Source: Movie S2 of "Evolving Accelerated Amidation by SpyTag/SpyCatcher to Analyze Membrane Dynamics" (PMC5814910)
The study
The authors engineer a peptide tag (SpyTag002) and a protein partner (SpyCatcher002) that join by a covalent bond, and use the pair to label intimin, an outer-membrane protein, on living bacteria so that its distribution can be followed over time.

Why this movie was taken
It is the bright-field companion to a fluorescence movie (Movie S1). Live E. coli express an intimin-SpyCatcher002 fusion and were labelled with SpyTag002 fused to the green fluorescent protein mClover; no cephalexin (a drug that blocks division) was added. Only bright-field is shown here, in a single grayscale panel, so the mClover label is not visible. Cells are dark rods on a grey background. Imaging was at 37 °C. The printed clock runs from 00:00 to 00:45 (hours:minutes; 45 min in total), in 10 frames, or about 5 min apart if evenly spaced. Scale bar 2 µm.

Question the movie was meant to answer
What do the labelled, untreated bacteria do over 45 min in terms of shape, size, number and position?

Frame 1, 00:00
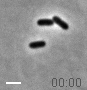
Three E. coli cells sit at different points of their division cycle. Each is an intact, uniformly dark short rod, about 2.0 to 2.3 µm long and 0.7 µm wide, with edges blurred by roughly 0.1 µm. The neighbour and the lone cell have no waist. The angled cell of the pair, the longest, is already slightly narrower at midcell (about 0.63 µm, against 0.69 and 0.75 µm in its two halves), so it may be starting to constrict. The pair meet near their poles at an angle, but they are probably not recent sisters: in the companion fluorescence film the angled cell carries at least twice the label of its neighbour, whereas new sisters should share a similar load.

In E. coli generally, a rod elongates at near-constant width because MreB-guided enzymes insert peptidoglycan along the side wall, while the poles stay almost inert. FtsZ then assembles a ring at midcell, and septal synthesis, which needs the transpeptidase FtsI, builds two new poles. Cephalexin blocks that step, and it is absent here.

These cells also carry intimin-SpyCatcher002 in the outer membrane, covalently coupled to SpyTag002-mClover. Because the bond is irreversible, the label should stay with the original protein as new envelope is added, but bright-field cannot show where it goes. This movie tests whether cells with this surface load still elongate, divide and hold their position at 37 °C. A healthy, well-fed cell could divide once or twice in 45 min.

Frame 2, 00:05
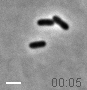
The three cells are elongating, but slowly: each rod is 0.06 to 0.09 µm longer than at the start, with no obvious change in width. That is close to the blur of the cell edges, so the shared direction of change is better evidence than any single length. If real, it fits insertion of new wall along the sides. A cell doubling every 20 to 30 min would lengthen by roughly 12 to 19% in 5 min, whereas these gain 3 to 4%. They may be adjusting after labelling and mounting, or their medium may support only slow growth; one interval cannot separate these.

No cell has divided. The angled cell of the pair is probably at the start of constriction: its midcell narrowing persists and is slightly deeper, about 0.60 µm against 0.63 µm before, with wider halves on each side. The change is close to the measurement limit, and a slight bend could contribute. The pair keeps its contact and angle, and the lone cell stays in place, so the bacteria appear held rather than swimming.

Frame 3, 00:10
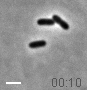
The angled cell of the pair is constricting: its midcell narrowing is now a shallow waist, about 0.57 µm across between halves of roughly 0.7 µm, clearest as a dent on its outer side. FtsZ-guided septal synthesis would draw the envelope inward there, although a slight bend could contribute and the two halves remain joined. The steady deepening since the start makes a passing irregularity of the outline unlikely.

This cell also lengthened most, by roughly 0.1 µm. The other two gained less than 0.1 µm, near the measurement limit, with no clear waist. Because the small gains continue in the same direction at near-constant width, slow side-wall growth is now more believable, but still well short of a 20 to 30 min doubling pace.

All three cells shift slightly together, which is field drift rather than motility, and the pair stays in contact.

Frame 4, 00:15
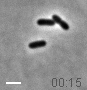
The angled cell of the pair is now clearly dividing: its shallow waist has deepened within 5 min into a distinct midcell constriction, with a sharp notch on the outer side and a gentler indentation on the inner side. This makes the bend considered at 00:10 insufficient as an explanation. The site splits the rod into two similar halves, as expected when the Min system and nucleoid occlusion confine the FtsZ ring to midcell. FtsI and its partners are probably building the septum while the Tol-Pal system draws the outer membrane inward. The waist remains dark, so separation is not visible, and bright-field cannot tell whether the cytoplasm is already partitioned.

The other two cells gain only about 0.05 to 0.1 µm each at near-constant width, continuing slow elongation without a definite constriction. The surface-displayed fusion therefore does not prevent this cell from starting division. The pair stays in contact, and no cell swims.

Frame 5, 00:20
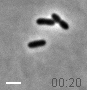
The angled cell is now in late division: within 5 min its midcell constriction has deepened on both sides, from about 0.51 to 0.42 µm, leaving a narrow, slightly paler bridge between two similar daughters with rounding new poles. The narrowing has been under way for at least 20 min, since it was already measurable at 00:00, so this is at the slow end for *E. coli*; in rich medium septum formation typically takes 10 to 15 min [PMC8418109]. Septal synthesis is probably well advanced, with amidases splitting the shared peptidoglycan so the outer membrane can fold in. The cytoplasm may already be partitioned, but bright-field cannot show this, and the daughters have not visibly parted.

This cell gained roughly 0.13 µm end to end, partly perhaps from new pole formation. The other two gained about 0.1 µm each, so slow elongation continues. The neighbour in the pair has a faint dent near its middle (about 0.62 µm, against 0.66 and 0.72 µm on either side), possibly early constriction or a slight bend.

The neighbour's pole now abuts the near daughter's flank, as elongation carries the two touching cells past each other.

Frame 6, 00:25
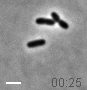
The two daughters of the angled cell are beginning to hinge at their division site. They lay nearly in line at 00:20, but now the daughter touching the neighbour has tilted by roughly 10°, leaving a kink at the pinched junction. A continuous, stiff peptidoglycan cylinder would resist this, so septal wall splitting by amidases is probably well advanced, leaving a flexible link. The neighbour's elongating pole presses near this junction and could supply some of the turning force; uneven splitting around the septum is another possibility. The poles still touch or lie too close to resolve, so separation is not established.

The neighbour's faint midcell dent persists and is now visible on both sides, making early constriction more likely, though its two halves are also slightly offset, so a bend still contributes. It and the lone cell each gained only about 0.1 µm or less, and the lone cell shows no waist. The cells are therefore progressing through division asynchronously, with no swimming.

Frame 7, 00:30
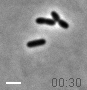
The neighbour in the pair is now dividing. Its faint midcell dent has become a definite waist, with a notch on one side and a shallower concavity on the other, between two similar halves. The halves also meet at a slightly greater angle, so bending contributes, but a bend alone would not indent both sides. FtsZ-guided septal synthesis is probably drawing the envelope inward; at about 0.54 µm, the waist is at the stage the angled cell passed between 00:10 and 00:15, so the two cells' cycles are offset by 15 to 20 min.

The angled cell's daughters keep their kink of roughly 20° but have turned little further, so the hinging slowed after 00:25. Their new poles still meet at a narrow junction, and complete separation cannot be confirmed. The neighbour's pole, advanced by roughly 0.1 µm of growth, presses against the near daughter, and crowding may help hold this arrangement.

The lone cell gains 0.1 µm or less and shows no waist. A second labelled cell entering division makes a general block by the surface fusion less likely.

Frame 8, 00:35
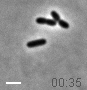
The neighbour is continuing to divide: its midcell waist has deepened modestly on both sides, from about 0.54 to 0.50 µm, and its two similar halves are more distinct. Septal synthesis is probably still drawing the envelope inward, but the waist remains broad and dark, without the narrow, paler bridge the angled cell had by 00:20. It matches the angled cell at about 00:15, so the offset is close to 20 min and the two cells constrict at a similar rate.

The angled cell's daughters hold nearly the same kink while both swing together by about 4°, with the near daughter still wedged against the neighbour's pole. Their new poles remain too close to resolve, so amidases may have finished splitting the wall without the daughters being pushed apart; in crowded, non-swimming cells, growth often supplies that push.

The neighbour and the lone cell each gain only about 0.1 µm or less. The lone cell keeps a uniform width with no waist, consistent with continued side-wall growth before visible constriction.

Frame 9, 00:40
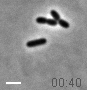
The neighbour is moving into late division: its midcell waist, still broad at 00:35, has sharpened on both sides from about 0.50 to 0.43 µm into a narrower, slightly paler bridge, and the two halves now have rounded shoulders. Septal synthesis has probably built much of the new poles, though bright-field cannot show whether the cytoplasm is sealed. The cell has reached the width the angled cell had at 00:20, so the offset stays near 20 min. Its constriction has already lasted about 20 min since the faint dent at 00:20, and it is not finished.

Elongation continues alongside septation. The neighbour gained about 0.1 µm, and its pole now nearly fills the gap beside the far daughter's new pole. The angled cell's daughters hold their kink, and the junction between them is now as pale as the zone where the neighbour touches the near daughter. They are therefore probably separate cells still lying in contact, but no clear gap proves it.

The lone cell, now about 2.6 µm long, also gained at most 0.1 µm and remains waistless.

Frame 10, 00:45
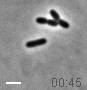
The neighbour is close to finishing constriction: its midcell bridge has narrowed to about 0.35 µm and paled further between two rounded halves, so septal synthesis is probably almost complete. This matches the angled cell at about 00:25, keeping their offset near 20 min. The halves still touch, and no separation is visible.

The neighbour's pole advances by up to 0.1 µm into the junction between the angled cell's daughters, while the near daughter shifts outward by a similar amount. Growth is probably wedging the crowded cells apart, although the greyish contact zone, where blurred edges merge, still hides any gap between the daughters. The lone cell reaches about 2.7 µm and is, for the first time, very slightly narrower at its middle than in its two halves (about 0.65 against 0.69 µm). This may be its first sign of constriction, but a single frame at this depth cannot establish it.

Over 45 min, then, one cell has probably become two, a second is nearly there, and the third has mainly elongated. Starting from 2.0 to 2.3 µm, none doubled in length, so growth was slow for 37 °C. With no unlabelled control, the surface load, medium and mounting remain possible causes. The fusion clearly permits elongation and constriction, and no cell swam.

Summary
E. coli grows by adding wall along its sides, then divides when FtsZ-guided septal synthesis builds two new poles and amidases split the wall they share. Here only the resulting shape changes are visible. Three intact rods, about 2.0 to 2.3 µm long at 00:00, elongated slowly at near-constant width. All three gained roughly 30 to 40% by 00:45, which suggests a length doubling time of about 95 to 120 min.

The angled cell was already slightly narrowed at midcell at 00:00, had a shallow waist by 00:10 and was deeply pinched at 00:20. By 00:25 its daughters had hinged by about 20° at the junction. By 00:40 that junction was as pale as the contact between two different cells, so they are probably separate, although no clear gap ever opened. Its neighbour followed the same course about 20 min later: a faint dent at 00:20, a definite waist at 00:30, nearly pinched through at 00:45. Each constriction therefore lasted about 25 min or more. The lone cell mainly elongated, with at most a trace of midcell narrowing at 00:45. Crowding probably pushed the neighbour's pole into the daughters' junction.

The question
The movie answers this clearly for shape, size and position, and partly for number. The cells stayed rod-shaped and lengthened (compare 00:00 with 00:45). One constricted and its halves hinged (00:00 to 00:25), a second constricted later (00:20 to 00:45), and the third reached about 2.7 µm without a definite waist. Three cells therefore became probably four, possibly five if the neighbour's cytoplasm is already partitioned, which bright-field cannot show. No cell swam; movements were small shifts, tilts and growth-driven displacements. The labelled cells can thus grow and divide, but three cells without an unlabelled control cannot show whether the label slows them. In the companion fluorescence film the angled cell carries by far the most label, yet it constricted first, so there is no sign here that a heavier load delays division. Intimin's distribution is not addressed by bright-field; that film shows the angled cell's label strongest at its old poles and weak at the division site at about 00:25.

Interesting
1. Growth is slow for 37 °C, and constriction, at about 25 min or more, also runs longer than the 10 to 15 min reported for normal growth in rich medium [PMC8418109]. Intimin overproduction may burden the envelope, or the medium or mounting may limit growth. An isolated cell in the cephalexin film lengthened by about 34% in 45 min, so the slow growth is shared with that preparation and is not peculiar to these three cells. I am fairly sure of the slow growth, not its cause. Unlabelled, uninduced and rich-medium controls, filmed together, would separate these.

2. The lone cell, at about 2.7 µm with only a trace of narrowing, is longer than the neighbour was at its first definite waist, roughly 2.4 to 2.5 µm. If E. coli adds a set length per cycle, this cell may have been born longer; alternatively, its FtsZ ring is delayed. My confidence is moderate, since the difference is not far above edge blur. Following lineages from birth with labelled FtsZ would test it.

3. The angled cell's daughters hinged as the neighbour pressed near their junction, then stayed in contact. Contact force, uneven wall splitting (the outer notch was deeper) or intimin-mediated adhesion could contribute. The hinging is clear; its cause is a guess. Compare isolated dividing cells, amidase mutants and cells lacking the fusion, using a membrane dye to detect separation.

